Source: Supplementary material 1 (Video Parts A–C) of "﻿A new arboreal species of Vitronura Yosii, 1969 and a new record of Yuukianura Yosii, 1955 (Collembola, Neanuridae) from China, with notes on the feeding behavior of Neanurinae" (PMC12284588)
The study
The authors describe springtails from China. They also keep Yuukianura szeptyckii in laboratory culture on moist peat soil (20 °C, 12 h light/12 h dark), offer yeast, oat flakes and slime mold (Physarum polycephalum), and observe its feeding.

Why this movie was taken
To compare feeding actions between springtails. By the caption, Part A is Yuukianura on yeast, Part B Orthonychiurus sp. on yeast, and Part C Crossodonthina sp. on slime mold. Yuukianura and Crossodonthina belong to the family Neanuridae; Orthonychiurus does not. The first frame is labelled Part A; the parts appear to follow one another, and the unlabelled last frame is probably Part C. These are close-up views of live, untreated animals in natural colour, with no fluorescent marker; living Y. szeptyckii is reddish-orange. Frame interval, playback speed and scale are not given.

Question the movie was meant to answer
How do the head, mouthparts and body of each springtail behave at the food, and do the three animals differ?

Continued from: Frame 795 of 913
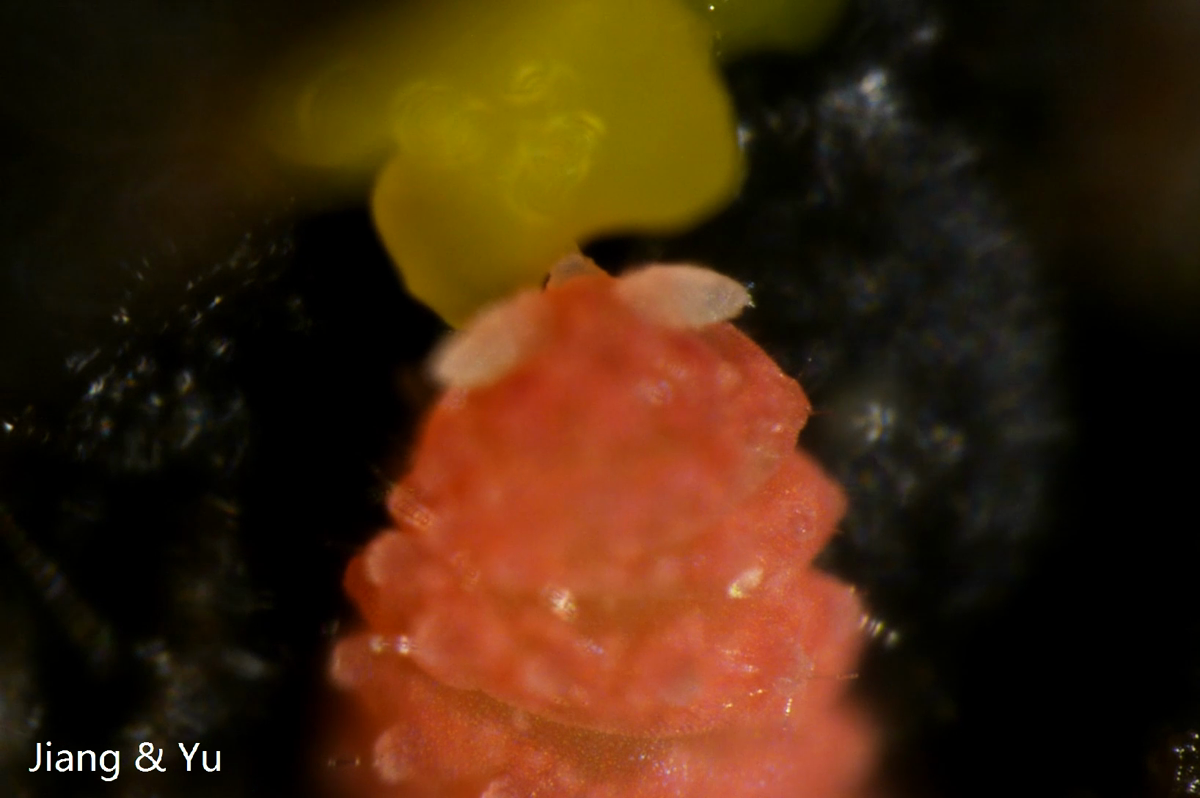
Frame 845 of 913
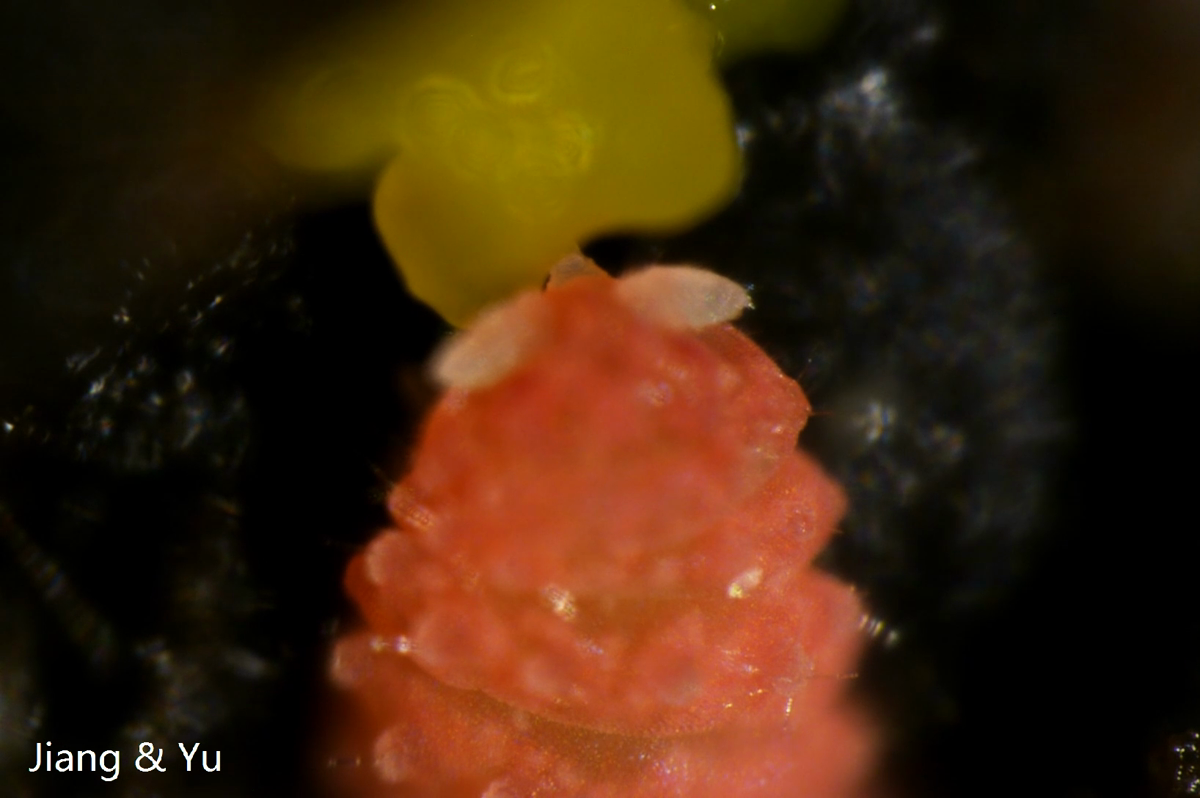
The *Crossodonthina* keeps feeding posture at the same spot, while the *Physarum* surface above it continues to change slowly. The mouth cone, small dark gap and outspread antennae hold their arrangement, and the tubercles behind the head stay put, so neck and trunk muscles are probably just maintaining contact. No push, draw or release appears.

On the plasmodium, the ring-like highlights fade and shift gradually relative to one another, although the animal and substrate stay still. This supports the earlier view that the surface itself is flexing, rather than the view moving. Actomyosin contractions that drive streaming are a plausible cause; cytoplasm drawn out through the cone could also relax the surface, and the two may act together. The lobe's edges move inward at most very slightly, too little to show that food has been lost. Neither flow toward the mouth nor stylet or pharyngeal movement is visible, so sucking remains an inference from steady contact.

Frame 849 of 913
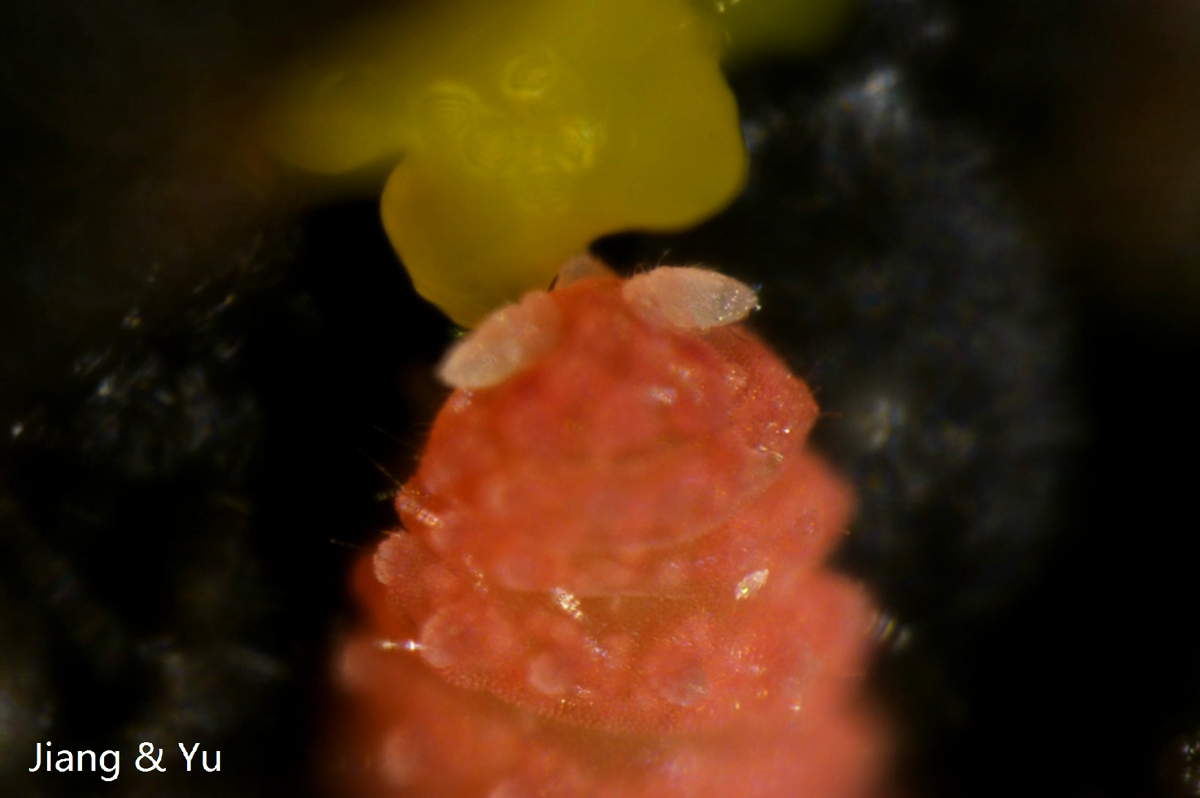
The *Crossodonthina* keeps its mouth cone against the *Physarum* and makes no visible feeding stroke. Head, antennae, lobe and substrate shift together slightly while the focus rises, so nothing here needs muscle action beyond holding posture.

The higher focus brings the antennae and upper head into view as the cone blurs, so the cone lies at a lower level and the antennae sit above it, angled away from the contact. Fine bristles and a cluster of tiny points at one antennal tip are probably sensory. As in the *Orthonychiurus*, steady antennal probing seems unnecessary once the mouth is in place; the cone's own sensilla may monitor the food, though that is a guess.

The hollows between the head tubercles sharpen with this refocus, and so do the plasmodium's ring-like highlights, so neither change tells us about pumping or contraction here. The slow rearrangement seen before came at nearly steady focus and still points to a flexing surface.

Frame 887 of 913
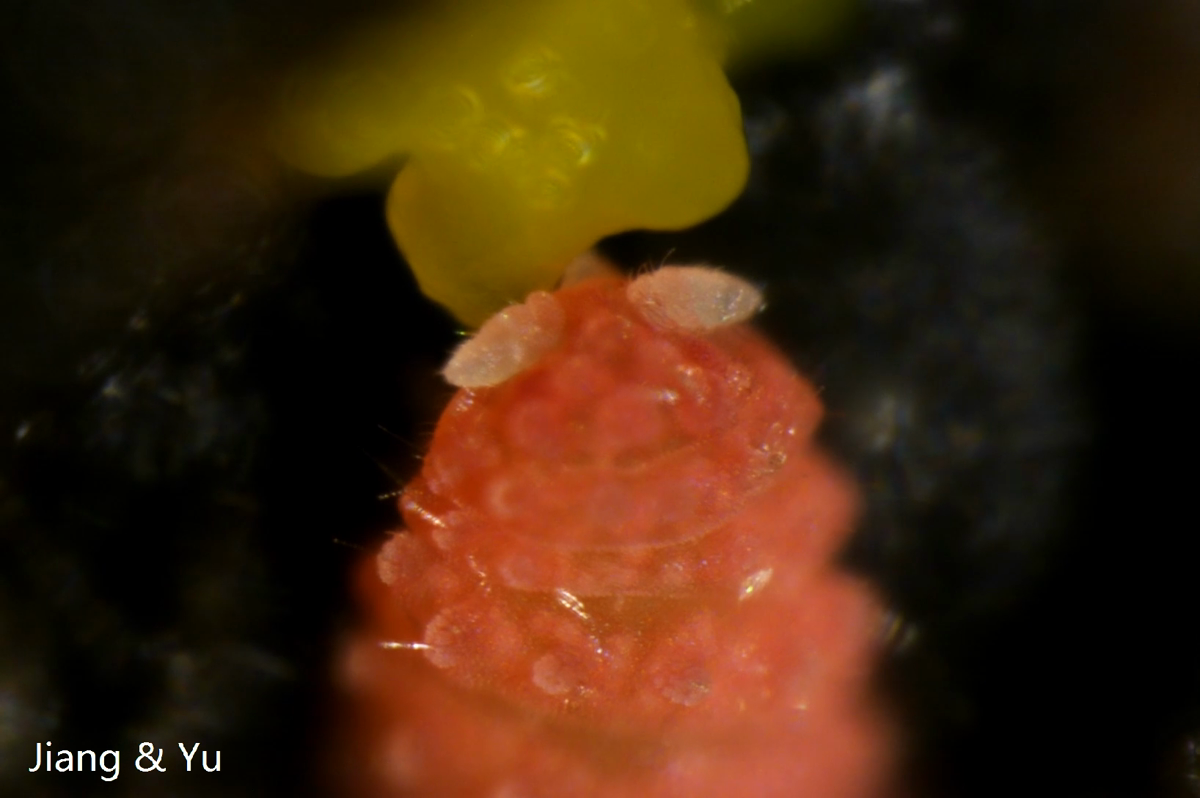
The *Crossodonthina* holds its mouth cone at the same place under the *Physarum* lobe, and still no push, slow draw or release appears. Its head, outspread antennae and the lobe move together by only a tiny amount, as the view does, so the neck and trunk are probably just maintaining a fixed contact. This adds to the contrast with both yeast feeders, but because food and species both differ, the stillness could reflect the soft plasmodium as much as the animal's mouthparts.

The focus rises further, bringing out the rounded tubercles on top of the head while the cone blurs and the dark gap beside it becomes hard to see; the gap's fading is therefore no evidence that the cone has moved deeper. The plasmodium's highlights sharpen and break up over the same interval, so this change cannot be assigned to contraction. The lobe neither dents nor clearly shrinks, and fluid uptake remains an inference.

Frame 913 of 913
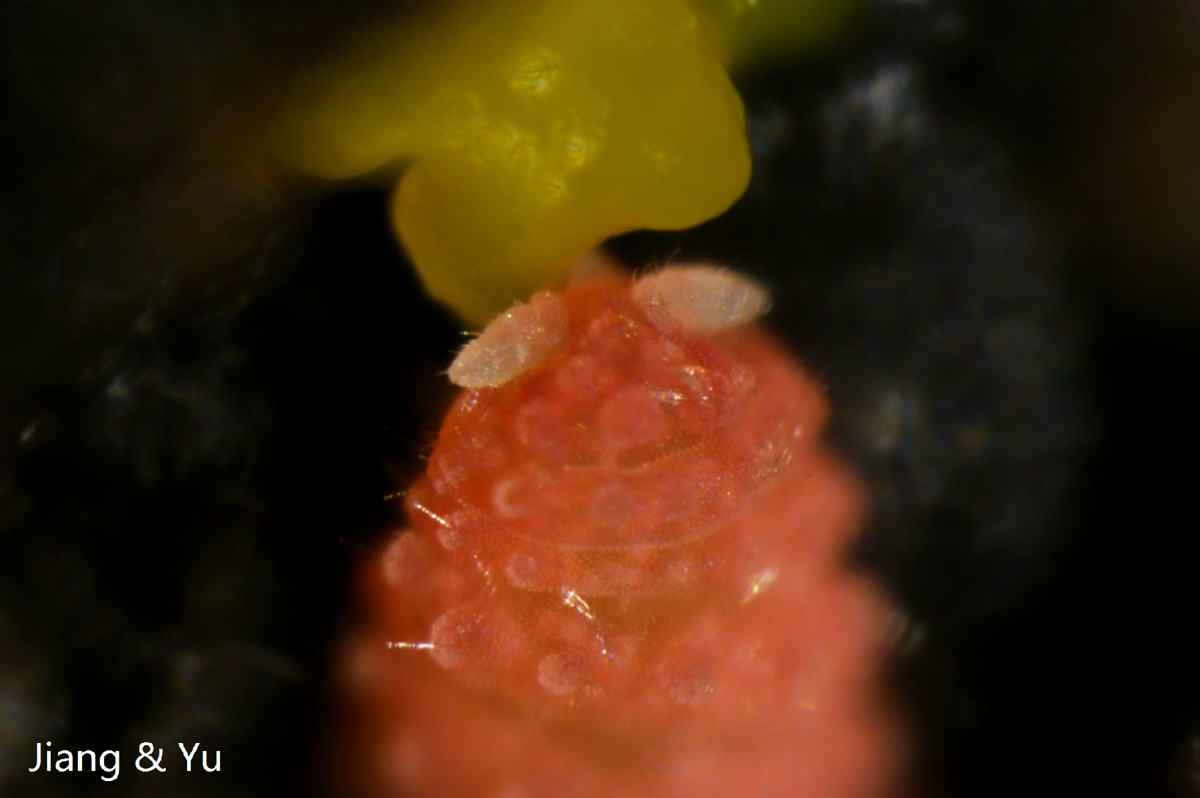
The *Crossodonthina* ends the movie still anchored to the *Physarum*, making no push, draw or release. Its head, antennae and the lobe shift together by a tiny amount, as the view does, so neck and trunk muscles are probably just holding posture. The blurred cone still reaches the lobe's underside between the outspread antennae. The plasmodium keeps its outline, and the small change in its highlights comes with slight refocusing, so neither contraction nor loss of cytoplasm is shown.

Across the movie, the behaviour divides by food more clearly than by family. Both yeast feeders, the *Yuukianura* and the *Orthonychiurus*, drew the head back slowly and returned it fast, the first with larger strokes that shifted its granule; this neanurid on slime mold kept one contact. A piercing-sucking head could suit both neanurids, dragged over firm yeast but only held still on soft plasmodium, yet with one animal per species, species and food cannot be separated. Stylet movement, pumping and swallowing remain hidden.

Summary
A springtail places its mouthparts on food by moving head and forebody over feet that hold on; the mandibles, maxillae and pharyngeal pump stay hidden inside the head. Only frame numbers are available for timing.

*Yuukianura* (frames 1-307) thrust its head quickly under a yeast granule and drew it back more slowly, several times. The granule moved toward the animal by about a quarter of a head length, mostly during draw-backs (15-30, 77-95). After one long draw (117-197) and a fast thrust (197-211) it moved on around the food, pausing at 261-287, with clawed feet holding the granule.

*Orthonychiurus* (309-629) repeated a smaller cycle: a slow draw away from the yeast, usually a brief release, then a return done mostly within two to six frames (311-315, 363-365, 413-415, 441-443, 473-475, 511-515, 571-577). One leg stayed fixed on the granule, while the front of the trunk moved with the head over roughly half to three-quarters of its distance. A blurred animal, probably another springtail, crawled past beneath it (about 341-390) without driving it off.

*Crossodonthina* (631-913) held its mouth cone at one spot on *Physarum*, without a visible stroke or pulsing. Neanurids lack a molar plate and have suctorial mouthparts (PMC4495557), but no mouthpart movement or intake was visible.

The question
The movie answers this partly. On yeast, *Yuukianura* and *Orthonychiurus*, from different families, both draw back slowly and return fast, with larger strokes and a shifted granule in *Yuukianura*. *Crossodonthina*, a neanurid like *Yuukianura*, keeps a nearly motionless contact on slime mold. The two neanurids therefore do not share one visible stroke, whereas the two yeast feeders partly do.

The movie does not show how the mouthparts work. No mandible, stylet, bite, detached fragment or fluid flow was resolved, so chewing and sucking remain inferences. With one short sequence per animal, and with *Crossodonthina* on a different food, it cannot separate species from food or from feeding stage.

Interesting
First, animals with different mouthparts use a similar slow-draw, fast-return stroke on yeast. Firm food may need dragging or levering whatever the mouthparts, while soft plasmodium may not. I am confident of the asymmetry, less of its cause. Offering both foods to all three species, with high-speed side views, would test it.

Second, the *Yuukianura*'s granule moved mostly as the head drew back, so the animal tugs or levers its food. Whether mouth or legs pull is unclear. Neanurids are reported to lack enzymes that digest fungal cell walls and to need fluid or fine suspended particles (PMC4495557), so such work might loosen or break yeast cells; that is a guess. Force sensors on the granule and images of its surface would test it.

Third, the *Physarum* surface rearranged at nearly steady focus under *Crossodonthina* (683-845) while the lobe's outline hardly changed. The plasmodium's own contractions or removal of cytoplasm could each do this, and streaming may replace what is lost. I am fairly confident that the surface flexed, but not of the cause. Dye-labelled plasmodium, gut imaging and an unfed control would test it.

